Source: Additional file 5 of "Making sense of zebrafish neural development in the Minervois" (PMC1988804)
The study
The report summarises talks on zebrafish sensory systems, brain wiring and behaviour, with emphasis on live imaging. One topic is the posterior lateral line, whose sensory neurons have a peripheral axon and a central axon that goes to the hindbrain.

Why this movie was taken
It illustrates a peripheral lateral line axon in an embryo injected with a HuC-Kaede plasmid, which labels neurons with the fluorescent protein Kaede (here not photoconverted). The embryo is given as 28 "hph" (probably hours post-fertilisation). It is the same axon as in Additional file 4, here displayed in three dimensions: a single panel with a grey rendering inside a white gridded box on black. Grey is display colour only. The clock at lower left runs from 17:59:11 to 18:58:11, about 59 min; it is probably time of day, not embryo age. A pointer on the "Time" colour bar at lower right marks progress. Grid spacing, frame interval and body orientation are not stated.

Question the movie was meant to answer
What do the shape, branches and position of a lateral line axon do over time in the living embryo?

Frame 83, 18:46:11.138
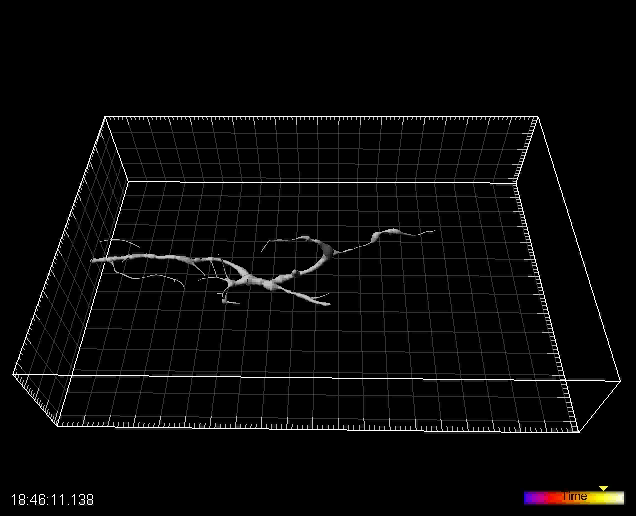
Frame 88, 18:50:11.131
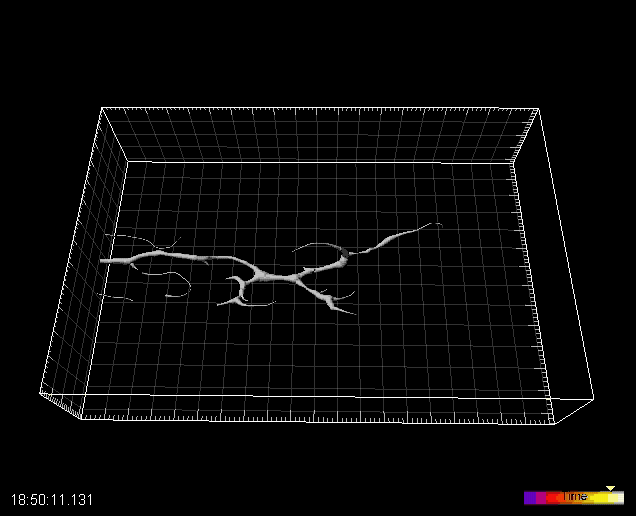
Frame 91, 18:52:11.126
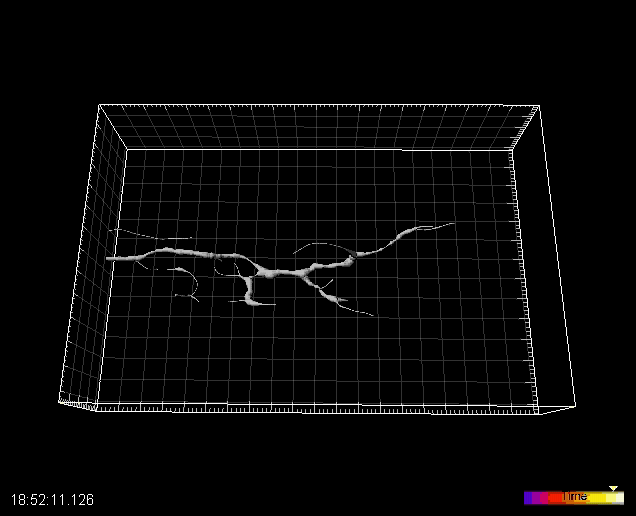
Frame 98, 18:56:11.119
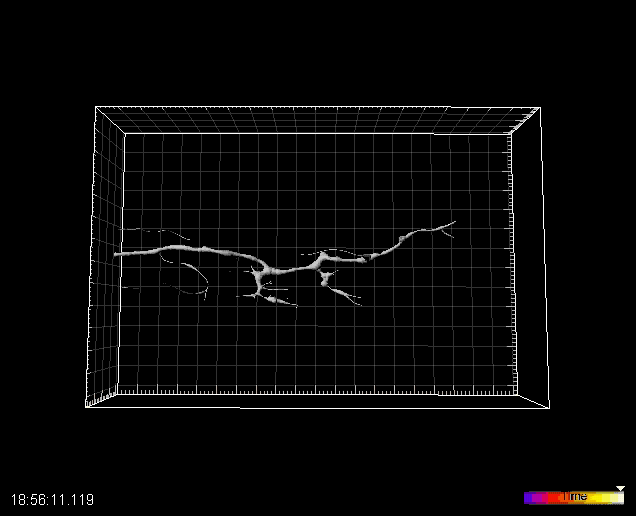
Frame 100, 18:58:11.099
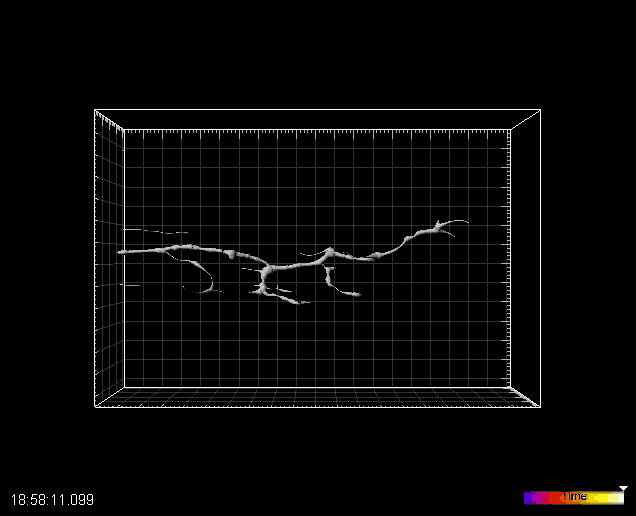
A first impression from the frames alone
The hooked branch point seems to stop moving at about 18:50 while everything distal to it keeps advancing. Seen: between 18:42 and 18:50 the cluster that bears the hooked branch moves distally relative to the box. From 18:50 to 18:58 the base of the hooked branch stays at about the same fraction of the box length, by rough eye estimate with allowance for the changing view, while the distal fork, the bend and the tip all move on. The notes report the lengthening between the side branches but not this switch from moving to nearly stationary. Inference: the proximal axon may have been anchored, perhaps through the hooked branch, which bears many side filopodia at this time. This is harder to explain by whole-embryo drift than the earlier common shift. In other work, sensory axons are carried with the primordium, so a change from carried to anchored axon would be of interest.

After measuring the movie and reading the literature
Hooked axon branch keeps moving after 18:50
In a fixed view of the one axon filmed, the base of the hooked side branch keeps moving distally after 18:50, while a bend in the shaft next to it nearly stops; why the bend stops is untested, and a lasting stop at the branch is not seen.

A growing lateral line axon must lengthen while its shaft, branches and tip move through tissue. The first reader proposed that the base of one hooked side branch stops at about 18:50 while everything beyond it goes on, as if a carried axon had become anchored. The needed test, 3D tracks corrected by fixed tissue landmarks, cannot be run: neither movie shows fixed tissue, and only one axon was filmed. I could measure that axon in Additional file 4, a fixed view with the same clock, which removes the camera rotation.

The hook base shows no lasting stop. It moves at 2.13±0.20 px/min after 18:50, and at 1.88-2.99 in four of four further measuring bands. Whether it slowed slightly is undecided: two bands speed up, two slow by about a quarter. The lower arm nearly pauses at 18:53-18:57, and the hook falls further behind the distal swelling after 18:50. What slows sharply at 18:48-18:50 is a neighbouring feature, the bend where the proximal shaft meets the bright cluster. The distal parts do advance, as stated, but they were already faster than the hook before 18:50. The camera cannot account for the bend slowing, since parallax at these positions is only about 7-12 px.

Why the bend slows is not shown. I first thought that slack was being taken up, because the arched shaft looks straighter by 18:58. Path length speaks against this as the main cause: the path/chord ratio changes only from 1.038 to 1.030. After 18:50 the path from the entry to the bend hardly grows, as a held segment would give. On the other side, the hook base closes on the bend, and a bump on the proximal shaft keeps moving toward it. Either the bend is only a shape, or the bump slides along a held axon. I prefer a change of shape in an axon carried forward, at about 55%, and leave 15% for a hold near the bend.

Minute steps of the hook follow the swelling and a faint second fibre, but not significantly the detached dim body. Drift alone also cannot give different speeds along one axon.

The source paper gives one sentence and legends. Forward motion of branch points and speed rising toward the growth cone are established in other neurons. What is left is one lateral line example in a living embryo. The anchoring reading is not supported, though a brief grip is not excluded; interest is low.

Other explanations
(a) Proximal axon held near the bend from about 18:48-18:50, as the first reader inferred. For: the bend slows, path entry-to-bend almost stops growing, hook falls further behind the swelling, filopodia on the hook at 18:53-18:58. Against: the proposed anchor, the hook base, keeps moving in all bands, and the proximal bump moves. About 15%; a brief grip at 18:53-18:57 on the lower hook arm is not excluded.
(b) Slack take-up as the main cause. For: the loop looks straighter at 18:58. Against: path/chord falls only 1.038 to 1.030. About 12%.
(c) Lower hook arm held until about 18:46, then released. For: still at 216-219 px for about 10 min. Against: peak weak or missing in several minutes, branch re-forming, one arm. About 10%; may coexist.
(d) Drift alone. For: several features slow together at 18:53-18:57, including the dim body. Against: different mean speeds along the axon; hook and dim-body steps are not significantly correlated. Under 5% alone, possible contributor.
(e) Rendering or perspective artefact. Against: seen in the fixed view, parallax limit 7-12 px. Under 5% for the bend slowing, but the rotating camera likely led the reader to the wrong feature.

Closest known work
Nearest opened: PMC6275320 (passages), a review stating that beads and axonal branch points move forward with docked mitochondria (citing Lamoureux 2010) and that axons take up slack. Same: a branch point that moves forward during elongation. Left as new: only that one lateral line axon in a living embryo shows such motion.
PMC3823856 (opened, passages): docked mitochondria move forward in a velocity gradient highest at the growth cone, with in vivo Drosophila data; forces dissipated through adhesion. Same gradient; different species and marker.
PMC5544698 (opened, passages): bulk forward translocation declines away from the growth cone, attributed to substrate friction; cultured neurons.
PMC6718271 (opened, passages): lateral line pioneer axons guided by the primordium. Same axon type; nothing on branch-point motion in the passages read.
Lamoureux 2010 and Sato 2010 were searched for and not found, so not opened.

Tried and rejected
Slack take-up, my first explanation, was tested by path length and demoted. 'Same hook speed before and after' was narrowed to 'no lasting stop' because the earlier speed depends on the band. A shared drift with the dim body was weakened: step correlation 0.49 over the first window but 0.27, p=0.20 over 12 steps. Threshold tip tracking was unreliable. The upper-contour vertex and the y=308 crossing were unstable after 18:50, and y=312 and y=316 jump after 18:54 as the shaft flattens. Column peaks of the hooked arm before 18:47 are sometimes weak or missing. Triangulation at 18:58 is ill-conditioned. Permutation p-values treat minute steps as independent.

